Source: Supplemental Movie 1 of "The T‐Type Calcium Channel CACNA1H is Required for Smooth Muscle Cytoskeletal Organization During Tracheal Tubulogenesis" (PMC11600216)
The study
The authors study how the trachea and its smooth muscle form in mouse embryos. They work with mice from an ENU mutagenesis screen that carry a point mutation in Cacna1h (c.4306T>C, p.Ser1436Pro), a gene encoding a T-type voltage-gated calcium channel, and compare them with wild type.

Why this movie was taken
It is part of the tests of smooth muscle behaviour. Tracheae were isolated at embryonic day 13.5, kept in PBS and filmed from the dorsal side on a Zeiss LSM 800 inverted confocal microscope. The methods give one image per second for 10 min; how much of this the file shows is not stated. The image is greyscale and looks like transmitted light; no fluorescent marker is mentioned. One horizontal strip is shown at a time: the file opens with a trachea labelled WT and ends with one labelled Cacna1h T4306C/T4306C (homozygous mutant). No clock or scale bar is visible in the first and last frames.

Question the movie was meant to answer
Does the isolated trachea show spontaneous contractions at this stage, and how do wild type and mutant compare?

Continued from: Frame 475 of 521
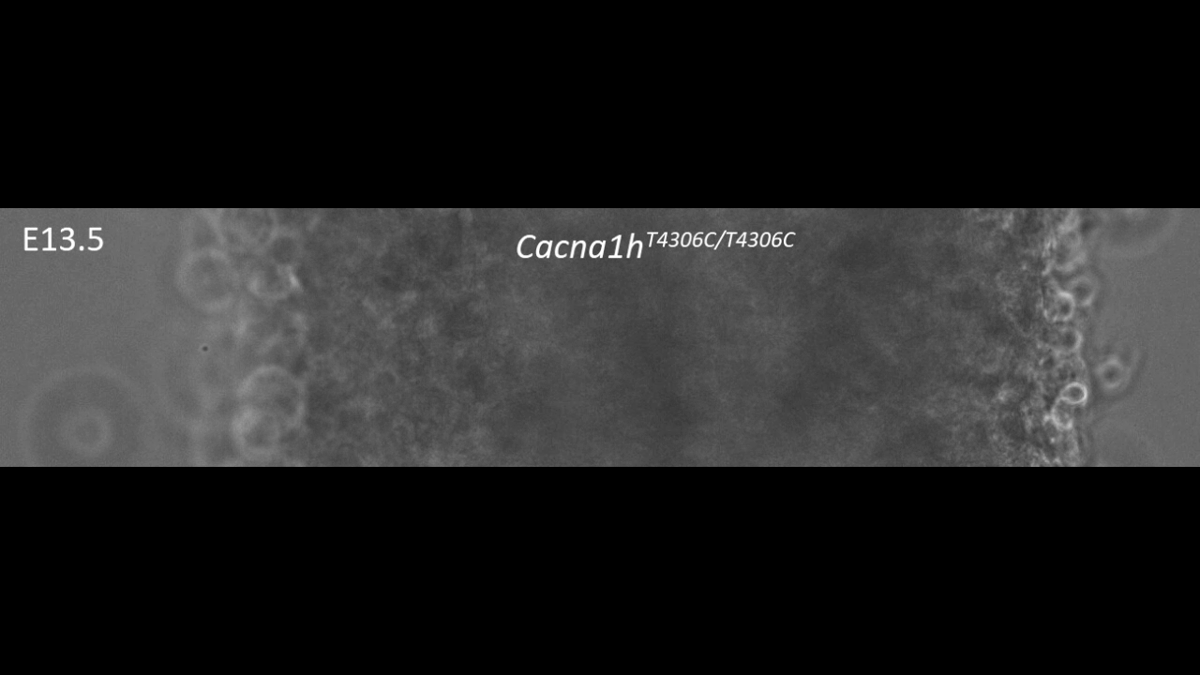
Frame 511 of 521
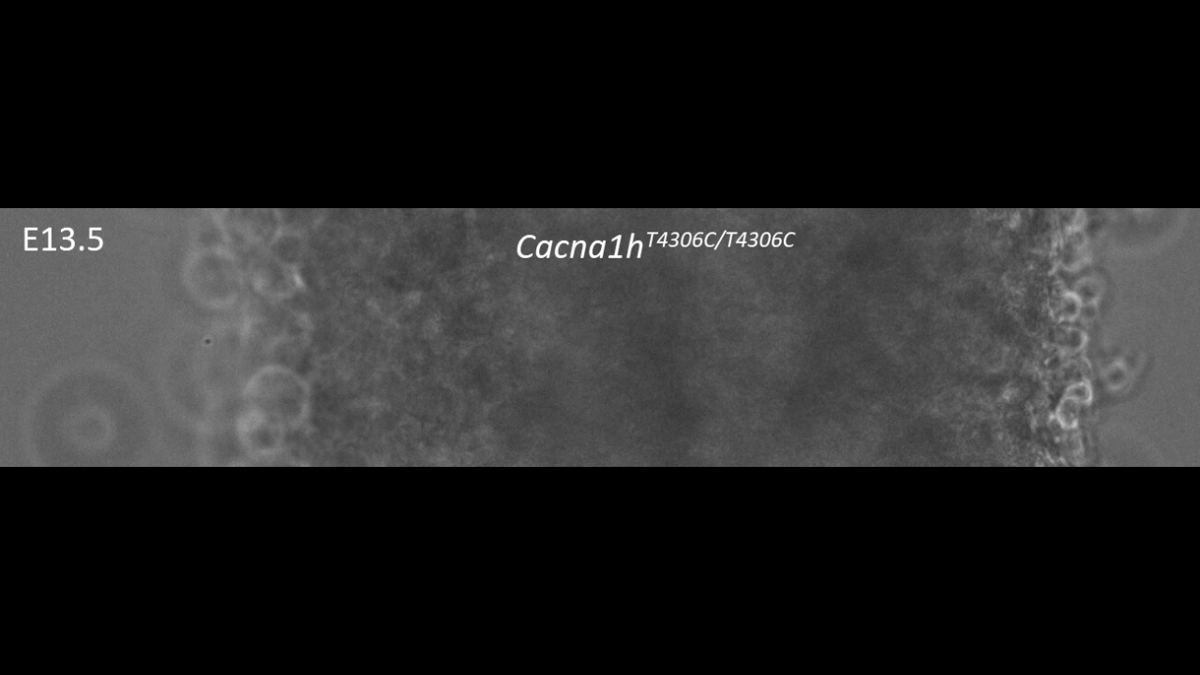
The mutant trachea drifts sideways as a whole and shows no contraction here. Landmark cells on both flanks creep the same way by similar amounts, inward on one side and outward on the other, so the tube's width stays within about 1%. Trachealis shortening should instead bring the flanks together. The wall between them travels by almost the same amount throughout, without compressing or stretching, so sliding explains this movement better than turning. The creep is slow, with no stroke and return.

The muscle may be resting or holding steady tone; constant width cannot separate these. This is the last image of the record, and the mutant has shown one slight, lopsided narrowing and return, while wild type narrowed about four times as deeply and from both sides. That is compatible with altered Cacna1h current weakening the drive to contract, but different anchoring, explant health or timing within a slow cycle could give the same contrast. Neither trachea has shown a repeating rhythm.

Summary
Trachealis smooth muscle lies mostly across the dorsal tracheal wall, so its shortening should draw both flanks inward. From other work, calcium entry or release activates myosin through calmodulin and myosin light-chain kinase; relaxation follows when calcium falls and myosin is dephosphorylated.

The wild-type trachea kept its width until about frame 97, narrowed quickly by roughly 6% to frame 131, and reached its narrowest, 8–9% below the start, near frame 170. The wall between the margins converged on the midline by even more. It then widened at a slowing rate and had recovered about two thirds of its width by frame 265, after which one image is held until the mutant begins. Outer cells also slid and changed focus, so some rolling or bulging accompanied the contraction.

The mutant record begins at frame 276. Its trachea crept sideways and widened slightly at first, narrowed by about 2% between roughly frames 360 and 415, mainly from one flank, returned over the next ten or so images, and then drifted without changing width. Each recorded image is held for about six frames, leaving about 46 wild-type and 41 mutant images. If these are consecutive images one second apart, which the file does not confirm, each trachea was followed for only some 40–45 seconds of the ten minutes. Calcium, voltage and individual muscle cells were not visible.

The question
The movie answers partly. The wild-type trachea contracts without evident added stimulus: both flanks and the wall between them converge from frame 97 to about 170, then recoil. Only one cycle appears, so rhythm is not shown.

The mutant is not still. It probably makes one small contraction and relaxation (about frames 360–475): the same middle region of wall compresses and re-expands over a similar number of images, but the margins narrow only about a quarter as much and mainly from one side, with rolling mixed in. Activity therefore looks weaker rather than absent, which is compatible with altered Cacna1h reducing the drive to contract. One explant per genotype, different surrounding tissue, possible differences in anchoring and a record shorter than two cycles prevent attributing this to the mutation.

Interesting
1. The granular wild-type outer cells slide along the tube and change focus during narrowing, then largely return by frame 265. Contraction may bulge, twist or lengthen the wall, perhaps through obliquely aligned muscle. Confidence is moderate that the motion is reversible, low on its cause. Fast volumetric imaging of labelled muscle, with and without a myosin inhibitor, would test this.

2. The wild-type trachea contracted in PBS, which usually contains little calcium, although fetal airway muscle waves are reported to need both intracellular and extracellular calcium, and nifedipine stops airway peristalsis in mouse lung explants (PMC3840017). Internal stores or residual tissue calcium may sustain this activity for a time. Confidence is low because the PBS composition is unknown. Calcium imaging in calcium-free and calcium-containing medium, with T-type, L-type or store-release blockers, would separate the sources.

3. A large mass of granular outer cells clings to one wild-type flank but is absent in the mutant view. It could reflect dissection or tracheal level, or less likely a difference in mesenchymal adhesion. Confidence in a genotype effect is very low. Blinded dissection of many littermates, with mesenchymal and cell-death markers, would decide.

